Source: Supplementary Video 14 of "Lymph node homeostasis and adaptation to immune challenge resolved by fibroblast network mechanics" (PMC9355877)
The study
The authors examine the mechanics of the network of fibroblastic reticular cells (FRCs) in mouse lymph nodes at rest and after immunization. They use laser cuts, drugs and deletion of the FRC surface protein podoplanin (PDPN).

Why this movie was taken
It is one of a pair of day 5 laser-cut movies, with and without Pdpn deletion. This one is the deletion (Pdgfra-mGFP-CreERT2 x Pdpn fl/fl, tamoxifen before immunization), 5 days after immunization (CFA/OVA in the matching figure). It shows a live 200 µm lymph node slice kept at 37 °C. Green is membrane-targeted GFP driven from the Pdgfra locus, marking FRCs; it does not report PDPN. The yellow line, labelled 1, marks the site cut with a 760 nm pulsed laser 1 s after imaging began, across a connection between FRCs. Single panel, single z-plane, 50 frames about 0.5 s apart, 25 s in all. Scale bar 10 µm.

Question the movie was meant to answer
When one connection of the PDPN-deleted FRC network is cut, does the surrounding network move, and if so how fast, how far and in which directions?

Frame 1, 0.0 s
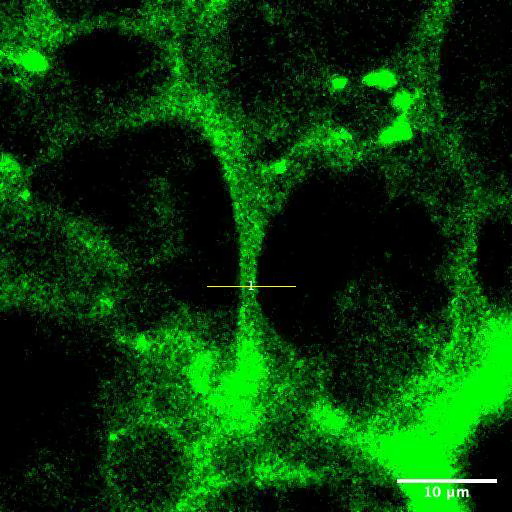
Fibroblastic reticular cells (FRCs) build the lymph node's scaffold, joining through their processes into a three-dimensional network that ensheathes collagen-rich conduits. Lymphocytes pack and crawl through the spaces between; they are unlabelled here and probably occupy the dark gaps, some of them 15-20 µm across. From other work, FRCs pull on this network through actomyosin, and podoplanin promotes that pull by coupling ERM proteins to RhoA/ROCK signalling. Dendritic cells bearing CLEC-2 can bind podoplanin and relax the FRCs, letting the node expand as lymphocytes accumulate. By day 5 the network is therefore loaded both by its own contractility and, probably, by the stretch of the swollen tissue.

Here the FRCs should lack podoplanin, although membrane GFP marks the cells and cannot confirm its loss. Severing one connection tests what tension remains: initial recoil speed reflects tension relative to viscous drag, while the extent and direction of movement show how load is shared.

The network is still intact. The target process, under 2 µm wide at the cut site, runs unbroken between a branched junction above and a brighter, thicker FRC region below. Its smooth flare into the upper junction fits a process under tension, but packed neighbouring cells could shape it too, so only the recoil can tell.

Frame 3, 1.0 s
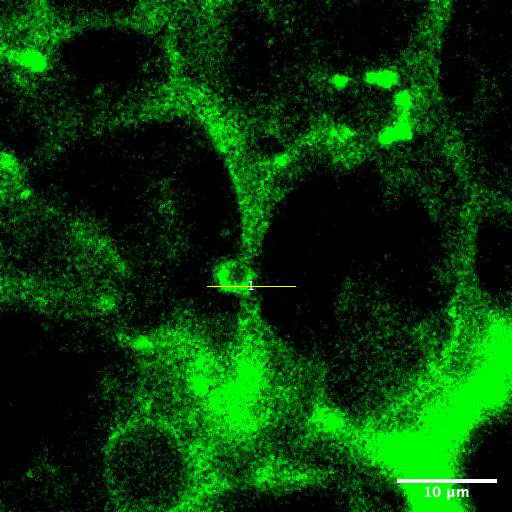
The laser has hit the FRC process and the network has begun to recoil, so some tension was present despite the intended loss of podoplanin. The connection was unchanged at 0.5 s. By 1.0 s a GFP-rimmed ring about 4 µm across sits at the cut, and the process is broken up and dimmer around it. The ring is probably damaged plasma membrane ballooning or resealing around a vesicle, or membrane pushed aside by a laser-made bubble; one frame cannot separate these. It also hides whether the cut is complete.

Both sides move away from the cut, but unequally. Above it, a bright spot on the right-hand branch of the junction shifts roughly 0.6 µm within one frame interval, and the left-hand arm also moves by about 0.4-0.6 µm, while brighter spots farther along the right branch move 0.1-0.3 µm. Below it, the thick FRC region and its neighbours shift about 0.2-0.3 µm the opposite way. Motion in opposite directions rules out slice drift as the cause. Such speed fits passive release of stored tension rather than new actomyosin contraction, although a local laser shock could contribute.

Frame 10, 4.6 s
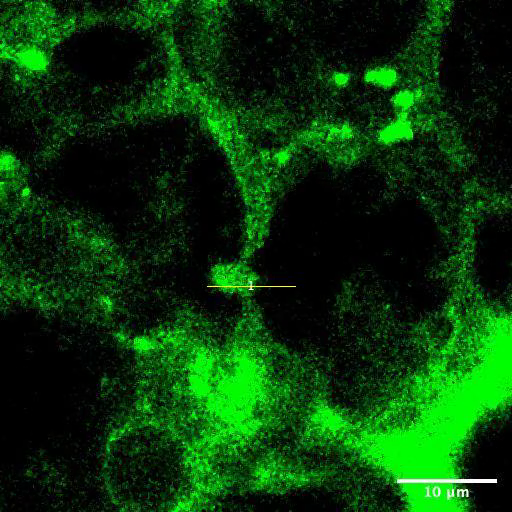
The recoil has slowed sharply, as expected when a viscoelastic network spends its stored tension against drag from its matrix and packed neighbours. The marked spot on the upper branch creeps only about 0.5 µm farther from the cut over 3.6 s, roughly 0.1 µm/s against the initial 1 µm/s or so. The upper process also shifts slightly sideways. The left-hand arm of the junction moves about 0.3 µm more, and spots farther along the right branch 0.1-0.3 µm, in much the same direction. This suggests that load is passed along both arms of connected FRCs. The thick FRC region below keeps the 0.3 µm or so it gained at the cut but adds almost nothing, probably because it is better anchored or was less loaded.

The ring's hollow centre fills by 1.5 s, leaving a persistent clump of GFP-labelled membrane. That favours a short-lived laser bubble or collapsing membrane bleb over a stable vesicle. The lower stump loses nearly half its signal, far more than the whole field does, so membrane has probably drawn away or tilted out of the plane. Thin membrane still links the clump to both stumps and no wide gap opens, so an incomplete cut may be limiting the recoil.

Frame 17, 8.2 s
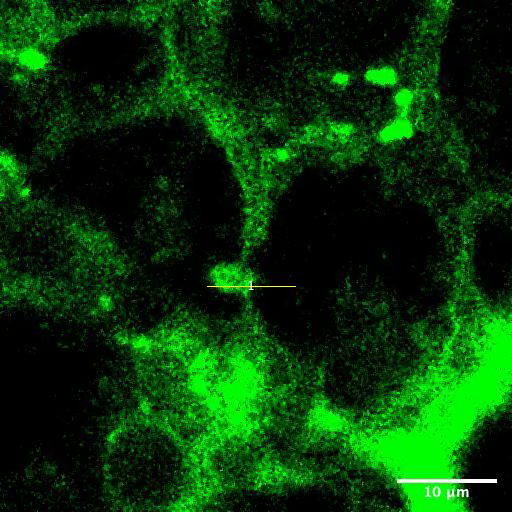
The network is settling towards a new mechanical balance, with most of the fast recoil already spent. The marked spot on the upper branch creeps only about 0.2 µm farther from the cut over 3.6 s, near 0.06 µm/s. Brighter spots farther along that branch move about half as much, and the far upper-left spot only slightly less than those. The FRC region below stays almost still. This uneven motion fits slow viscoelastic creep that fades with distance from the cut, with slight drift or local tissue deformation adding about 0.1 µm.

The clump of FRC membrane persists at nearly the same size, with no clear sign that it is reconnecting the process. A thin strand still runs from it to the lower stump and has narrowed from about 2 µm to little over 1 µm wide, while the upper stump still tapers into the clump. Residual membrane, or an unlabelled collagen conduit core, could still be carrying load here, so the small recoil cannot by itself be read as low tension from podoplanin loss.

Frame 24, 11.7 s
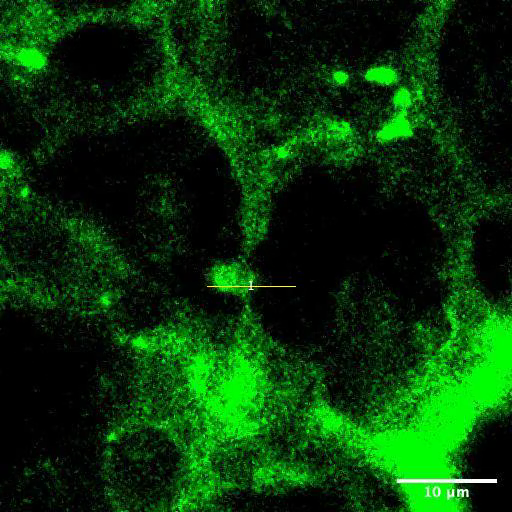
The cut network has nearly stopped moving, so the tension this cut released is now almost balanced by the remaining FRC connections, matrix and packed neighbours. The marked spot on the upper branch moves about 0.2 µm farther from the cut in 3.5 s, after about 1.5 µm in total. More distant spots move about 0.1 µm the same way, so only part of this is recoil. The FRC region below holds its position. Fast recoil followed by a near-plateau fits passive viscoelastic relaxation; new actomyosin pulling would probably build over tens of seconds or more, and none is evident.

The membrane clump stays beside the cut without spreading or clearly reconnecting the process. The link from the clump to the upper stump has begun to thin and dim, while a strand to the tapered lower stump persists without breaking or retracting. Either may still bear load, although slack membrane would look similar.

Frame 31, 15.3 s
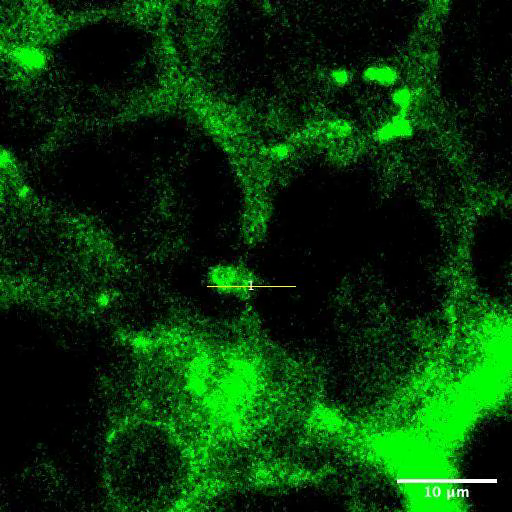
The FRC network has essentially reached its plateau, with little stored tension left to move it. The marked spot on the upper branch shifts only about 0.15 µm in 3.6 s. Distant spots, including the far upper-left one, shift just under 0.1 µm in much the same direction, so much of this is probably slight slice drift rather than recoil. The FRC region below the cut shows no separate pull away from it.

The remaining change is local and one-sided. The membrane joining the upper stump to the clump has dropped to roughly half its strength since 11.7 s, and the stump looks blunter. This loss builds over many frames and far outpaces bleaching, so the link is probably thinning, draining into the stump or clump, or leaving the focal plane. The strand to the lower stump stays about as strong as before, so the whole plane is not simply blurring. No jump in the network accompanies the thinning, so the upper membrane link probably carries little load, although an unlabelled conduit core could still hold the ends. The clump persists beside the cut, with no visible repair.

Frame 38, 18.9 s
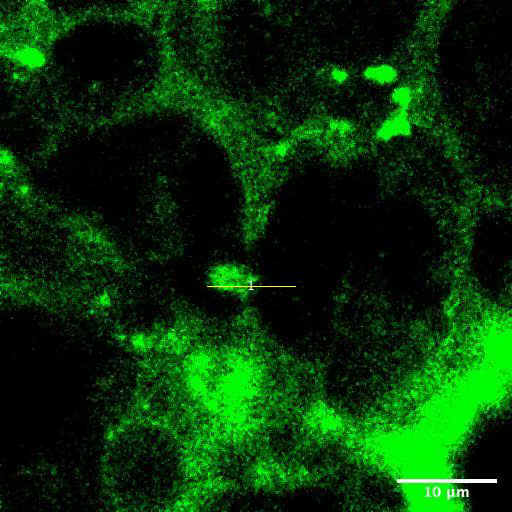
The FRC network stays at its plateau. The marked spot on the upper branch moves only about 0.15 µm in 3.6 s. FRC spots well away from the cut shift about 0.1 µm in a similar direction, so slight slice drift probably accounts for most of this. The FRC region below does not separate further from the cut, and nothing suggests renewed contraction.

The two membrane remnants now differ. The link between the upper stump and the clump keeps fading and is almost gone by 18.9 s, leaving the stump with a narrow free end. The thin strand from the clump to the lower stump persists at steady strength and about 1 µm width. The upper link is therefore being lost gradually, by retraction, thinning or movement out of the plane, rather than flickering with noise. Because the network does not jump as it goes, the link probably bore little load. A residual tether, perhaps around a conduit core, could still limit recoil; the lasting lower strand does not show repair.

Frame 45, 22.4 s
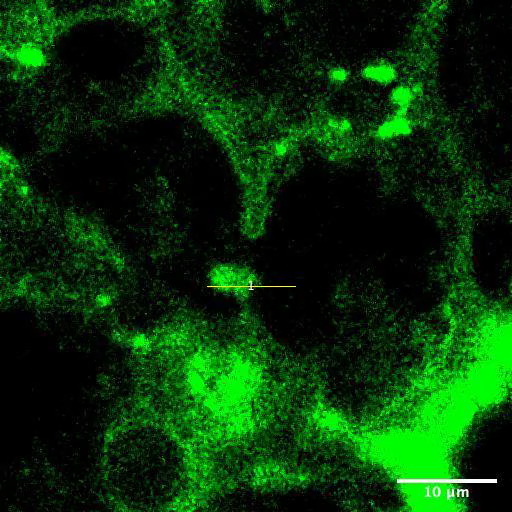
The upper end of the cut FRC process is rounding off locally, while the network around it stays in mechanical balance. Its membrane link to the clump, fading since about 12 s, is now close to background, and the narrow end left at 18.9 s has become a smooth, blunt tip about 2 µm wide, roughly 2-2.5 µm from the clump. This completes a gradual loss over about 8-10 s rather than a sudden break. A slow local focus change remains possible, although the clump and lower strand do not fade with it.

Membrane tension and cortex contraction probably draw the tip in as it reseals, but GFP cannot show whether it is sealed. The marked spot on the upper branch moves no more than about 0.1-0.2 µm, little more than distant spots, so losing this membrane link released no second recoil. That link therefore probably carried little load. The strand to the lower stump persists, and an unlabelled conduit core could still bridge the cut.

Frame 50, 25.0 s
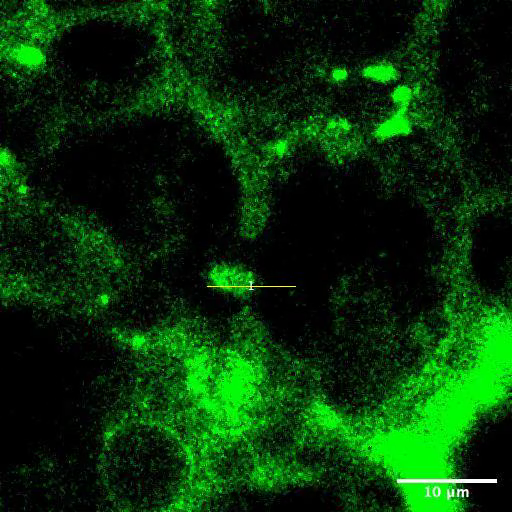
The FRC network ends the movie in mechanical balance: the marked spot on the upper branch moves under 0.1 µm in 2.6 s, no more than distant spots. The upper stump keeps its blunt tip without reaching toward the clump, so its rounding now looks lasting, though sealing cannot be shown. The strand to the lower stump is still present, about 1 µm wide and as strong as over the previous several seconds, so the cut remains spanned on that side by thin membrane.

Overall, the FRCs intended to lack podoplanin still released some tension. The marked spot moved about 1 µm/s at first and nearly 2 µm in total, of which roughly 1.5-1.8 µm is recoil after allowing for drift. Both arms of the upper junction moved away from the cut, while the FRC region below moved about 0.3 µm the other way, almost all at the moment of the cut. Actomyosin pull that does not need podoplanin, tissue stretch or matrix elasticity could supply the tension. Whether podoplanin loss lowered it needs matched controls, and a surviving tether or conduit core could have limited the recoil.

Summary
FRCs form a connected scaffold around lymphocyte spaces. Their actomyosin pull, tissue stretch and matrix elasticity can all load it, with drag from matrix and packed cells slowing its movement. In other mice, cuts in vivo showed T-zone network tension nearly doubling at days 4 and 8 of inflammation (PMC9355878). Here the FRCs should lack podoplanin, though GFP cannot confirm this. The connection was intact until the cut, seen at 1.0 s. A short-lived membrane ring then collapsed into a persistent clump, and the upper junction recoiled at about 1 µm/s while the FRC region below shifted about 0.3 µm the other way. By 4.6 s the marked spot, about 12 µm from the cut, had moved about 1.1 µm and slowed to roughly 0.1 µm/s. It had moved about 1.5 µm by 11.7 s, then crept to nearly 2 µm by 25.0 s. Distant spots also moved about 0.5-0.7 µm, partly leftward drift shared by the whole field, so local recoil is nearer 1.5-1.8 µm. The membrane linking the upper stump to the clump faded steadily from about 12 s and was almost gone by about 19 s, and the stump rounded without a second recoil. A thin strand to the lower stump lasted to the end, and the process did not visibly rejoin.

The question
Yes, the network moved, so the cut released some tension. The marked spot recoiled at about 1 µm/s (0.5-1.0 s), slowed by 4.6 s and neared a plateau by 11.7 s. It moved nearly 2 µm in total, or 1.5-1.8 µm after estimated drift. Movement was away from the cut on both sides but uneven. Above, both arms of the junction moved, with a smaller early sideways shift of the upper process; a spot on the right branch about 18 µm away moved about 1.1 µm before drift correction. Below, the FRC region moved about 0.3 µm, nearly all at the cut. In the one matched movie without deletion, structures about 14-22 µm from the cut moved 0.7-1.0 µm in the first interval on both sides, against about 0.2-0.6 µm at similar distances here. That fits lower tension without podoplanin, but it is one cut of each kind in different geometry. Initial speed also rests on one frame interval, one plane misses depth, and the cut may be incomplete, so replicates are needed.

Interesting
1. The FRC network recoils unevenly: the upper junction moves at least twice as far as the thick lower region. The lower side may be stiffer or better anchored. The asymmetry is clear, its cause uncertain. Cutting matched processes on each side, with collagen imaged in three dimensions, would test this.

2. The upper FRC stump loses its membrane link to the clump over about 8-10 s and rounds, without further recoil. Membrane tension or cortical contraction may be closing it while a separate element, perhaps the conduit core, carries load. That core may itself be reduced, because conduits are partly disrupted in swelling nodes while FRC contacts stay connected (PMC6899512). I am fairly sure of the rounding and unsure of the mechanism. A membrane-impermeant dye, collagen labelling and myosin inhibition would test resealing, the core and contraction.

3. The membrane clump stays beside the cut, about 2 µm off the original process axis, instead of following the upper stump. A similar clump forms in the matched movie without deletion, so it is probably a response to the laser rather than to podoplanin loss. Here it may be stuck to matrix or a neighbouring cell, or tethered by the lasting lower strand. Its position is clear, its attachment a guess. Cutting the lower strand would test this.

